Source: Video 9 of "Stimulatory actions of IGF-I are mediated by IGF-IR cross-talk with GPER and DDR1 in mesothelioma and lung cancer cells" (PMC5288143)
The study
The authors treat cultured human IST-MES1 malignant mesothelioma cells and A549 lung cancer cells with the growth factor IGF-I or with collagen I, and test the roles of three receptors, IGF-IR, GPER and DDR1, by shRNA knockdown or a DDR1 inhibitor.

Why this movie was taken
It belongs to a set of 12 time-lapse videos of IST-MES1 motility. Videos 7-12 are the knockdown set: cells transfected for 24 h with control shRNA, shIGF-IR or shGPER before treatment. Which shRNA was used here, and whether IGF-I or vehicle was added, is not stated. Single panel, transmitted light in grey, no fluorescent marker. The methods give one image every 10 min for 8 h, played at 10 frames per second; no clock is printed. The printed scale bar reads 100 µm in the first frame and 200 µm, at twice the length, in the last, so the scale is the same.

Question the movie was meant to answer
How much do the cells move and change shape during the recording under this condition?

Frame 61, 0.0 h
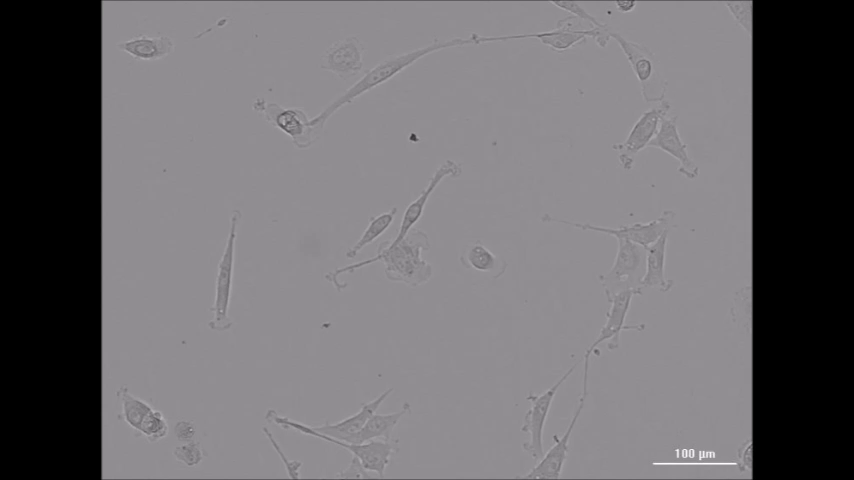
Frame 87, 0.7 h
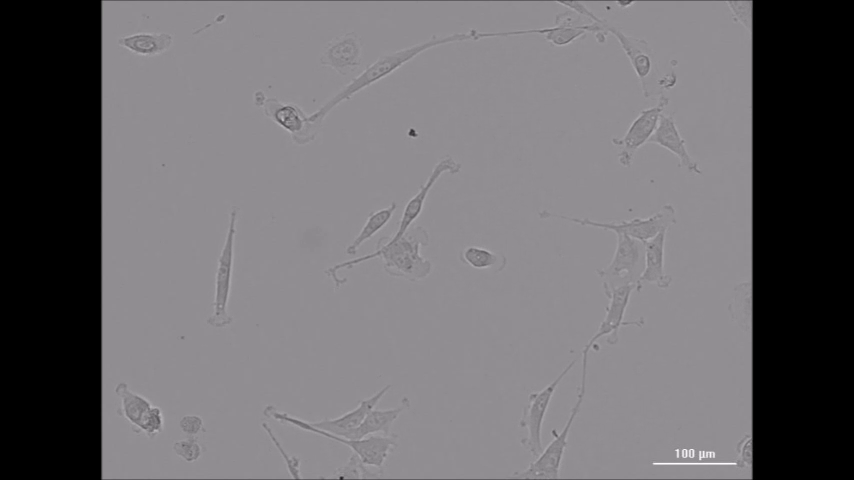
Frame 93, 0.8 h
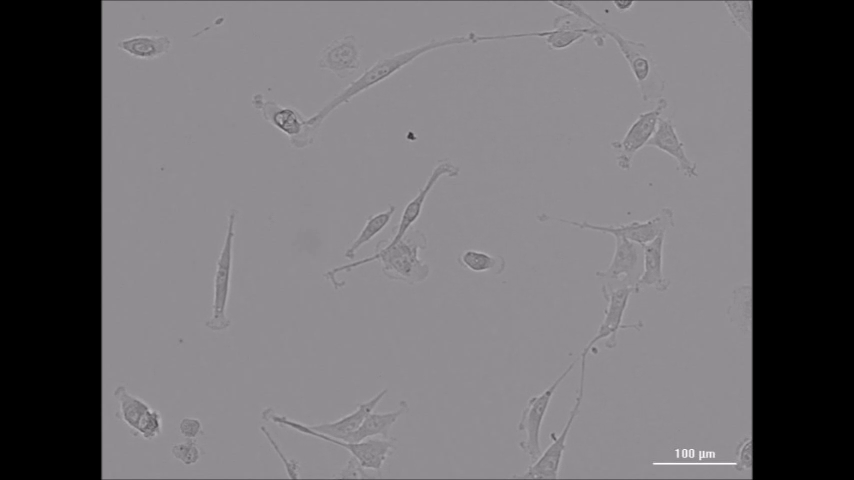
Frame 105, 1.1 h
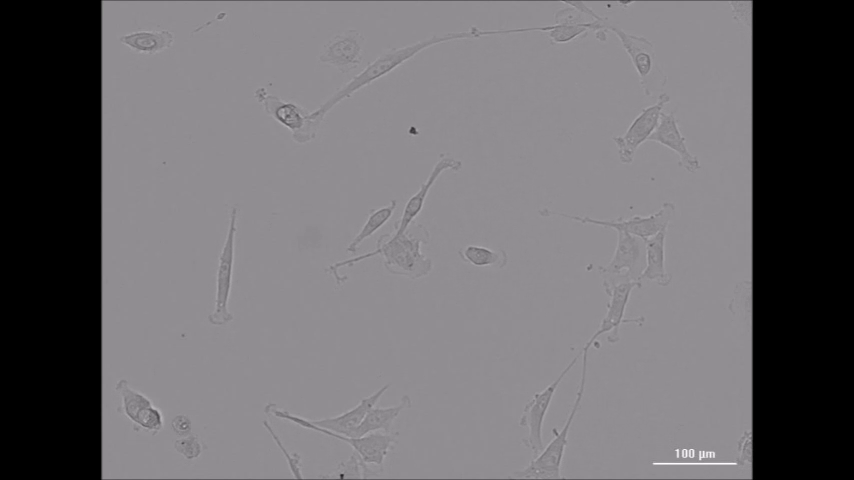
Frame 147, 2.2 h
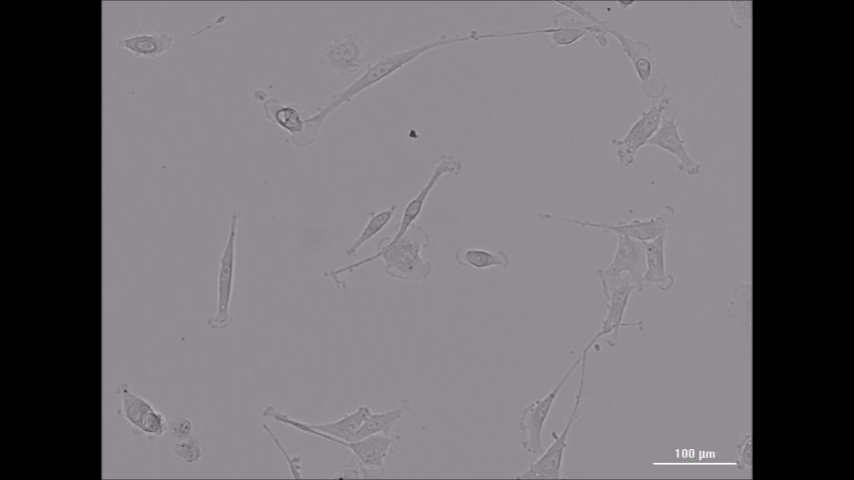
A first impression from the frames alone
Internal compartments become a stable two-lobed, septated body while the surrounding lamella stays spread. Seen: at 0.0 h the cell is one oval body with irregular internal lines. From about 3.5 h it looks two-lobed, and by 5.4-6.3 h one lobe is divided into several sharply bounded compartments beside a smoother lobe. The thin lamella remains on both sides. Known: entosis, engulfment, macropinocytic or methuosis-like vacuoles and multinucleation can all give such walls. Inference: the slow change with a living-looking margin fits a cell-in-cell structure or vacuole growth and fusion better than ordinary death. Part of the thin crescent may belong to the spindle's foot, so the refractile body could be sitting on or in the neighbour's margin.

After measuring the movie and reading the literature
A bubble-filled cancer cell slowly becomes two-lobed
In one mesothelioma cell, bright walled compartments that were already there when filming began become sharper and settle beside a smooth lobe as the whole body grows by about a quarter; it is probably a vacuole-filled cell, but without stains a cell inside a cell or a dying body cannot be excluded.

The tests that would identify this structure, such as nuclear and membrane stains, dextran uptake and a viability dye, cannot be run on a grey transmitted-light movie. What follows is one cell of about 25 in the field, and its cause is untested.

That cell does change. Stabilised crops show an oval, dark-rimmed body at the start, a waist by about frame 206-224, and later a round lobe with about three bright walled compartments beside a smoother grey lobe. The body grows from about 600 to 756 µm² and from 35 to 40 µm long. The one neighbour that could be segmented reliably stayed at about 565 µm², and other cells show no trend in sharpness, so general focus drift is not the reason. Lamella surrounds the body throughout.

Several results limit the claim. The compartments were present in the first image, and their number does not rise, so the movie does not show vacuoles being born or a cell being swallowed. Internal contrast fell and solidity rose slightly, so the sharper walls and the waist rest on the eye. From frame 320, where the scale bar changes, every image repeats one from frames 242-319, partly out of order. About 43 different images exist, about 7 h at 10 min each, and the late stability is replay. The title card reads vehicle, shIGF-IR.

The best guess is a living vacuolated cell with its nucleus in the smooth lobe. One cell in the vehicle/shGPER movie looks alike, with bright compartments around a grey round body, and stays spread to the end. But it shrank instead of growing and never became two-lobed, so it matches the look, not the change. It does show that the look can occur without IGF-IR knockdown. The exact change recurred in 0 of 4 distinct other movies. A cell inside a cell remains possible, although no entry, crescent nucleus or enclosing vacuole is seen. A swelling, dying body on a neighbour's lamella is also possible, because the lamella's owner is unclear.

The paper uses these videos only for motility; its text and Figure 9 do not describe the event. Bright vacuoles and cell-in-cell structures are well known. In Ewing sarcoma IGF-1R silencing prevented one kind of vacuolization, which gives no support to knockdown as the cause. This is a real, single-cell example of a familiar appearance. Separately, files s007 and s008 are identical in all 349 frames and carry the same label.

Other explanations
1) Cell-in-cell (entosis or engulfment), about 25%. Seen for: a round, dark-rimmed, compartmented lobe beside a smooth lobe, with lamella around. Against: 0 entry events seen, no crescent nucleus or single enclosing vacuole resolved. In s001 a smooth sphere against a cell vanishes between f143 and f144 without the partner clearly enlarging, so it is no proven engulfment either. Membrane dyes needed.
2) Dead or dying refractile body on the lamella of the spindle or another cell, about 20%. Seen for: high contrast, debris at the tip, lamella ownership unclear (from about f170 the lower lamella's edge runs into the spindle), growth that could be swelling. Against: smooth outline, no blebbing or fragmentation. Viability dye needed.
3) Multinucleation or failed division, about 5%. For: two lobes. Against: bright unequal compartments, no nucleoli seen. Nuclear stain needed.
4) Focus, registration or codec artefact: rejected as the main cause of the growth. The replay after f320 is an artefact that inflates apparent stability.

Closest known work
Nearest opened: PMC3118192 (passages read): phase-lucent macropinocytic vacuoles in glioblastoma cells followed over time. Same: large bright compartments in a living cell. Differs: drug-induced, many vacuoles forming and fusing, dye-proven. What is left as new is only one unlabelled IST-MES1 cell with pre-existing compartments and a slowly separating smooth lobe.
PMC5346761 (passages read): IGF-1R needed for CD99-induced methuosis in Ewing sarcoma; silencing IGF-1R prevents the massive vacuolization. Differs: opposite sign to a claim that shIGF-IR causes vacuoles; vacuoles 0.3-2.5 µm.
PMC8534218 (passages read): review of cell-in-cell forms; entosis has a giant vacuole and crescent host nucleus, neither resolved here.
PMC5342458 (not opened, seen): review of vacuolization in death and survival.
PMC4631112 (not opened, seen): cell internalization in cytology of a canine pleural mesothelioma; patient material, not a cell line.

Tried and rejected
Watershed compartment count: too noisy, no rise. Solidity as a waist measure: moved slightly the other way. Internal contrast as a wall-sharpness measure: fell. s011 cell as a match for the growth: it shrank. Two of three attempted same-field control cells: segmentation unstable, discarded. s001 sphere as a positive cell-in-cell control: disappears in one step, not usable. s010 bright oval: leaves the view after three sampled frames. IGF-IR specificity: not supported, one cell and a look-alike in vehicle/shGPER. Frames after 320 as evidence of stability: replay.

